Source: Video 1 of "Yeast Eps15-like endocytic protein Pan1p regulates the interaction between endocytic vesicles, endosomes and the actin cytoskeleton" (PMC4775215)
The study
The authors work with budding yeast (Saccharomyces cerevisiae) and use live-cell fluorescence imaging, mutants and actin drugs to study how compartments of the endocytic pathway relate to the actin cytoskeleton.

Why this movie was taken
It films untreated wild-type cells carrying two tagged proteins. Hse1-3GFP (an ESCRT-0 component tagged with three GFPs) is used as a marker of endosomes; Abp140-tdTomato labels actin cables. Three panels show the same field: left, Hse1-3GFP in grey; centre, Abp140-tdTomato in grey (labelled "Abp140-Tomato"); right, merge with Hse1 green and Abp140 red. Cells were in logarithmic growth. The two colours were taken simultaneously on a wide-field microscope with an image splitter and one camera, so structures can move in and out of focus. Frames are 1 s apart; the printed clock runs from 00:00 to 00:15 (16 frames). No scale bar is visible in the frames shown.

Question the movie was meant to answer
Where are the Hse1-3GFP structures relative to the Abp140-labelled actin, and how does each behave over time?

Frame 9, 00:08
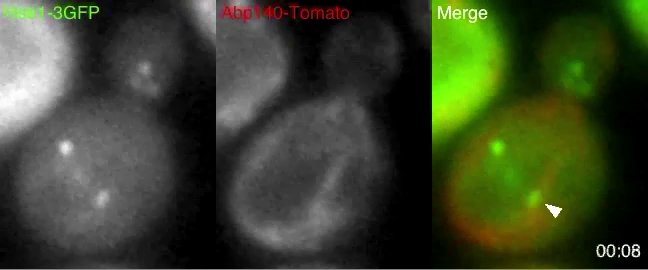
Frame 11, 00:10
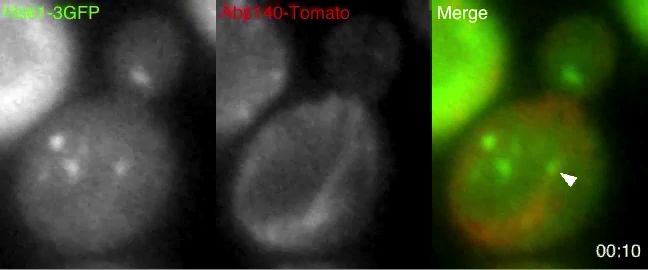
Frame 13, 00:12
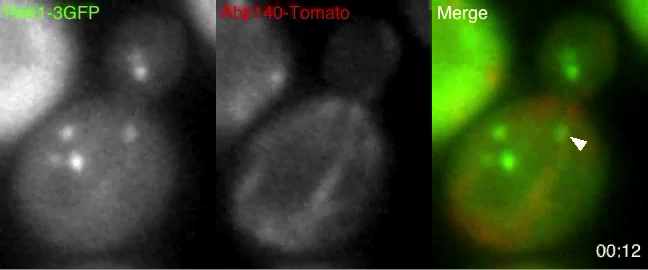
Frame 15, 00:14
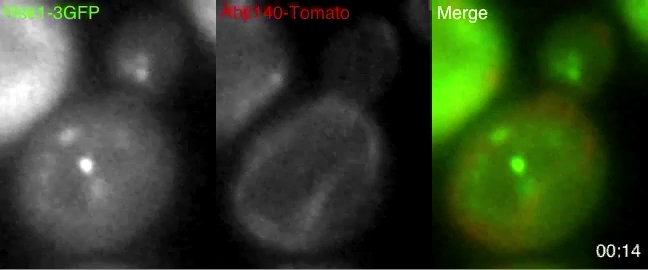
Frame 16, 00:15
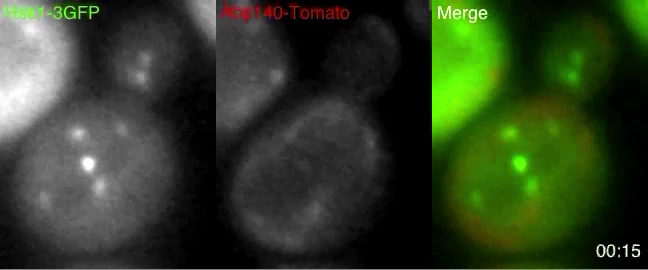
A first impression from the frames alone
Two endosomes drift together with nearly constant spacing and orientation. Frames: from 00:09 or 00:10 the two Hse1 puncta stay roughly 1 µm apart (assuming a 5 µm mother) along nearly the same line, while both shift about 0.4 to 0.6 µm in the same direction across the cell. The early pair has similar spacing and orientation at 00:00. The traveller does not share the shift between 00:12 and 00:13, so stage drift is a poor explanation. The notes treat the two as separately confined. Inference: both may ride one larger unseen body, such as the vacuole surface or an ER sheet, or be tethered to each other, so that local endosome motion is partly motion of the support. The neighbour steps back at 00:14, so any coupling is loose.

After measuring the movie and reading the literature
Two yeast endosomes briefly shift together, loosely
In one yeast cell, two endosomes shift about half a micrometre the same way for a few seconds while staying about 0.8 micrometre apart, but this is one pair in one cell, is not clearly beyond chance, and does not show a physical link.

Whether yeast endosomes move singly or are carried together by a larger body cannot be decided here: no vacuole or ER is labelled, depth is unmeasured, and there is no second untreated wild-type movie. What follows is one pair, in one cell, over six steps.

The geometry is real. From 00:09 to 00:15 two Hse1 endosomes in the mother stay 31.0 ± 2.1 px apart, about 0.8 µm on the Fig. 3E scale, and shift about 0.51 and 0.42 µm toward the same side. Stage drift is excluded: cell rims move no more than about 2 px, with a planted-shift control, and the endosome travelling on the cable moves differently.

The coupling is modest. Step coupling is 0.60, permutation p = 0.09. If each endosome is confined to where it was seen, coupling has p = 0.075 and steady spacing p = 0.06. A free walk makes the combination rare (0.0007). All these are uncorrected for choosing the pair by eye. Most of the agreement lies in three steps, 00:10 to 00:13 (0.84); the other three give 0.39. Of six pair comparisons in this movie, only this one reaches 0.6.

The reader's supporting point, that the early pair looks the same, fails. It matches at 00:00 only; within four seconds spacing falls from 31 to 18 px, the axis swings 30°, and horizontal steps oppose each other. The lower spot then disappears for three frames, so its identity is uncertain.

Two carriers were tested as far as the data allow. A dark region that may be the vacuole shows no coupling (-0.03, a poor measurement). During the shared steps that region and the actin cable move left while the pair moves right, which also counts against flow of the whole interior, my earlier preference. Riding a vacuole remains possible, since Fig. 6E shows wild-type endosomes along its rim.

Videos 2 and 5 gave 0 of 710 qualifying windows, but with many noise tracks; bright tracks leave one window.

The paper shows this cell in Fig. 3E-F without marking the pair; Figs 4 and 6 and both supplements contain no analysis of endosome pairs. The nearest paper opened, PMC5665648, reports pairs or clusters of perivacuolar endosomes in yeast. My verdict: a real, brief joint shift, most likely two confined endosomes moving alike by chance. Many pairs in 3D with a vacuole marker would decide it.

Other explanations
1) Both ride a shared support (vacuole or ER surface): about 27%. For: y r = 0.90; Fig. 6E shows wild-type Hse1 endosomes tracing the vacuole rim over 30 s. Against: the dark, possibly vacuolar region does not follow the pair (C -0.03; A -0.15, B 0.20) and moves the other way in x in frames 11-14. That centroid is noisy and overlaps the spots, so the rival is weakened, not excluded. Untested: no vacuole or ER marker.

2) Bulk flow of the cell interior: about 8%. For: three consecutive shared steps (C 0.84). Against: cable, dark region and traveller do not share them. Flow limited to the pair's neighbourhood remains possible.

3) Direct tether: about 5%. For: 7% spacing SD. Against: early spacing falls from 31 to 18 px and the axis swings 30°; opposite x steps at 00:14; about 0.8 µm is far longer than a membrane contact (inference).

4) Focus or changing identity: about 4%. B vanishes in frames 6-8, is elongated at frame 10, then brightens about 2.5-fold while A dims; it may be several endosomes in turn.

5) Stage drift: about 1%; rims move no more than about 2 px.

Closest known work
Nearest opened: PMC5665648 (passages read). Yeast ESCRT puncta are small mobile peripheral objects or larger low-mobility perivacuolar ones, the latter being pairs or small clusters of MVBs. Same: neighbouring yeast endosomes grouped together. Differs: unresolved clusters; no displacement correlation in the passages read. Left as new: only a step-by-step joint shift of one resolved wild-type pair, n = 1.
PMC4775215 (source, opened): Hse1 endosomes move along the vacuole rim; vesicle and endosome move together in pan1-18TA.
PMC7338053 (passages read): prevacuolar endosome kinetics; no paired motion in those passages.
PMC8628263 (passages read): vesicles carried passively by cable flow, a similar 'moved by the support' idea for another object.
Search listing only, not opened: PMC4895713 (endosome traffic stirs other organelles in Ustilago), PMC9882315 (hitchhiking on early endosomes, Aspergillus), PMC8316374 (ER tethering of endolysosomes, mammalian).

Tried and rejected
- First drift estimate gave exact zeros; replaced by a rim fit with planted-shift control.
- Red Abp140 rim as drift reference rejected: bleaching and remodelling give apparent shifts up to 5 px.
- First automatic tracker missed late B (output truncated, simulation rerun); gated linking recovers the pair, C 0.65 and SD 1.97 px, as positive control.
- Videos 2 and 5: permissive threshold mostly noise tracks, strict threshold almost no pairs, so absence carries little weight.
- Dark region as vacuole proxy: noisy, no coupling.
- Bulk flow of the interior, my earlier best explanation: cable, dark region and traveller do not move with the pair. The cable reading is a simple peak position; its lowest row band is erratic.
- My earlier remark that steps outside the three-second run 'often disagree' was too strong: their C is 0.39, one clearly agreeing and two near zero.

